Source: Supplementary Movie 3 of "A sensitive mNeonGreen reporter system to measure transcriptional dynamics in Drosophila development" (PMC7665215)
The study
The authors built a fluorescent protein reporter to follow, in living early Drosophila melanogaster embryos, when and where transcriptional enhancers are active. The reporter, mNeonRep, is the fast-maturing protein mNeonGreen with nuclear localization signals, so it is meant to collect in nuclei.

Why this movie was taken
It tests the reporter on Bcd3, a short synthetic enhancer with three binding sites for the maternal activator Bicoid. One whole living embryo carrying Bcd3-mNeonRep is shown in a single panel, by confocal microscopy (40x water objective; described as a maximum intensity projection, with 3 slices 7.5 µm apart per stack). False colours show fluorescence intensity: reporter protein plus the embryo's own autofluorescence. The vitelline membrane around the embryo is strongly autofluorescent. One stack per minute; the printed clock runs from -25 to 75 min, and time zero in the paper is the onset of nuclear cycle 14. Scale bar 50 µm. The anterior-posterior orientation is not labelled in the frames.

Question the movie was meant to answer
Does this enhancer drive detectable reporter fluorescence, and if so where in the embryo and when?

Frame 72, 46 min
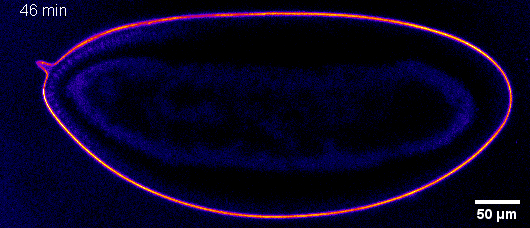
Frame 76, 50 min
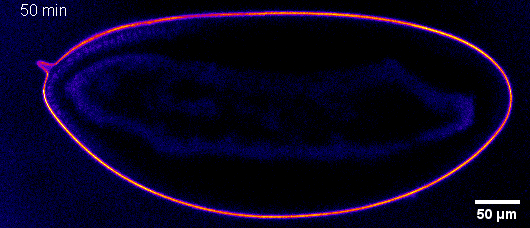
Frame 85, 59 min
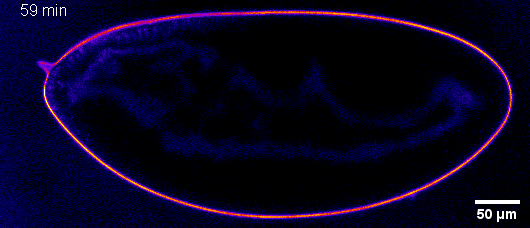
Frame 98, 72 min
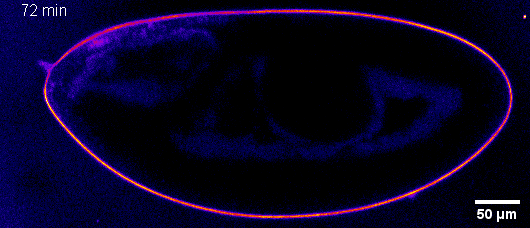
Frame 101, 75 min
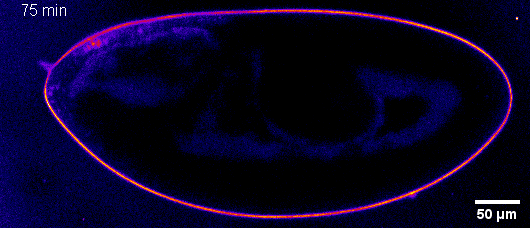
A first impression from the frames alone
Late, local brightening of the dorsal head group to the strongest signal of the movie. After about 65 min a compact group brightens steadily to the last frame, whereas the blastoderm signal had plateaued or fallen and Bicoid is expected to decline by then. The rise is too local for a general gain change, and the membrane as a whole does not brighten. A head-specific factor acting on the construct or its surroundings, persistent mRNA with stable protein, nuclear crowding, or cells moving into the sampled planes could produce it.

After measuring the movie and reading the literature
A few fly head nuclei brighten late
In the one fruit fly embryo filmed with a weak test enhancer, a small patch of dorsal head nuclei brightened about 3.5-fold in the last ten minutes, faster than leftover messenger RNA alone should allow, but the movie cannot tell whether these cells made more reporter or simply moved into view.

What cannot be answered comes first. There is one Bcd3-mNeonRep embryo, no nuclear marker, no full-depth stack, and no reporter-free or enhancerless embryo at this stage. The cause is therefore untested.

What is seen is solid for that embryo (1 of 1). Just under the membrane of the dorsal head, at about 11% of egg length, two to four nucleus-sized blobs brighten every minute from 66 min to the end. The shallow-band signal goes from 16.6 at 65 min to 58.8 at 75 min, against noise of about one unit. The brightest point ends 2.3 times above its earlier maximum on this arc. The membrane dims over the movie, so gain is not the cause, although the membrane stays brighter than the group.

The patch is not alone. In a deeper band all nine dorsal head windows rise 1.4-2.7x from 60 to 74 min, and the group window gives only 2.0x. By that measure hb_ant also has a local dorsal head region rising 1.5x from 65 to 74 min, as the group window does, though hb_ant only recovers a loss. The compact bright patch itself is absent from both comparable movies (0 of 2), which carry much stronger enhancers.

The authors report a similar trend for hb_ant: a dip at gastrulation, then a rise of about 1.5x across the anterior, which they ascribe to leftover mRNA. With their lifetimes, leftover mRNA in a fixed geometry gives 1.07x from 65 to 74 min, not about 3.3x. So something else is needed.

New production in place fits the smooth brightening, but not the timing. A start at 55 min should already show by 65 min and does not; a start at 60-63 min needs 57-104 times the earlier rate, more than the paper's hb_ant advantage of about 30-fold. No MS2 spots appear at the tip of the Bcd3 MS2 embryo to 72 min, weak evidence against it.

I therefore favour, at about 45%, movement and packing of brighter nuclei into the three sparse planes while the head folds. This leaves open why such cells are bright. New production stays at about 35%. A second factor reading the Bicoid sites is a hypothesis only, at about 12%.

The paper's Bcd3 plots stop before this stage, and my searches found no report of the patch. It is best filed as a sharper, single-embryo case of the late anterior rise already shown for hb_ant.

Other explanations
1. New local reporter production in these nuclei, about 35%. FOR: smooth brightening almost in place; neighbours at the same shallow depth gain 2-10 units against 33-34; same 11% position as the paper's Bcd3 maximum near 10%. AGAINST: in the model a start at 55 min needs a 28x rate and already predicts a 1.46x rise by 65 min, which is not seen (net 15-18 from 50 to 65 min). A start at 60-63 min needs 57-104x, more than the roughly 30x by which the paper ranks hb_ant over Bcd3. The 5.5 min doubling is shorter than the 6.6 min maturation time. The model compared two time points and was not fitted to the curve.
2. Persistent mRNA with stable protein alone, about 5%: predicts 1.07x from 65 to 74 min against about 3.3x. It can contribute to the general rise.
3. Nuclear crowding or thickening with no brighter cells, or nuclear re-import after a head division, about 10%. It fits the broad rise and the hb_ant dip and recovery. It does not easily give 2.3x the earlier peak in a maximum projection, where overlap does not add (inference). No clear dip precedes the rise in the group.
4. Autofluorescent or dying cells, or other artefact, about 5%. Gain is excluded; autofluorescence is not, because the wild-type control ends at stage 5.
If production is new, its source is untested: Bicoid, another head factor, or DSCP/vector/attP2 background.

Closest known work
Nearest opened: PMC7665215 (the source), Supp. Fig. 8. Same reporter, same stages, late anterior rise; but hb_ant, whole anterior, about 1.5x. What is left as new is only that in one Bcd3 embryo the rise includes a compact patch that reaches 2.3x the earlier peak and outruns the authors' leftover-mRNA account.
PMC8975551 (passages opened): Bicoid-only synthetic reporters by MS2, focused on nc13; the passages read do not cover gastrulation.
PMC11708921 (passages opened): toy enhancers active in an anterior-dorsal procephalic band from stage 5 with Bicoid and terminal input; similar place, native enhancers, fixed embryos.
Not opened, abstract openings only: PMC5515579 (Bicoid needed throughout the blastoderm stage), PMC1794437 (nuclear density changes before gastrulation), PMC9262390 and PMC12527948 (divisions and forces in the gastrulating head).
From memory, untested: Orthodenticle and Goosecoid read the same TAATCC core as Bicoid; some basal reporter vectors give head background.

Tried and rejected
- First membrane tracing wandered after frame 93; discarded and redone.
- Ridge tracing jumped onto bright nuclei in the other two mNeonRep movies; replaced by a trace fixed before reporter onset. There, 60 to 74 min, hb_ant windows change 0.80-1.48x, Kr_CD2 0.97-1.34x over most of the head and 2.0-2.4x at the posterior edge of its anterior domain. Kr_CD2 is near the display ceiling and could hide a group.
- MS2 spot count: hb_ant reaches 322 spots in a frame, so the detector works. Bcd3 has none in the anterior-most quarter of its field at any sampled time to 72 min. This counts weakly against strong new transcription, though the side viewed is unknown; a late Bcd3 signal near hb_ant strength should have been visible if in that field.
- My first ranking put new transcription first at about 50%. The model's required rate and predicted early rise, and the hb_ant local rise, count against it, so it was lowered.
- Early granule brightness probably included membrane and is not used.

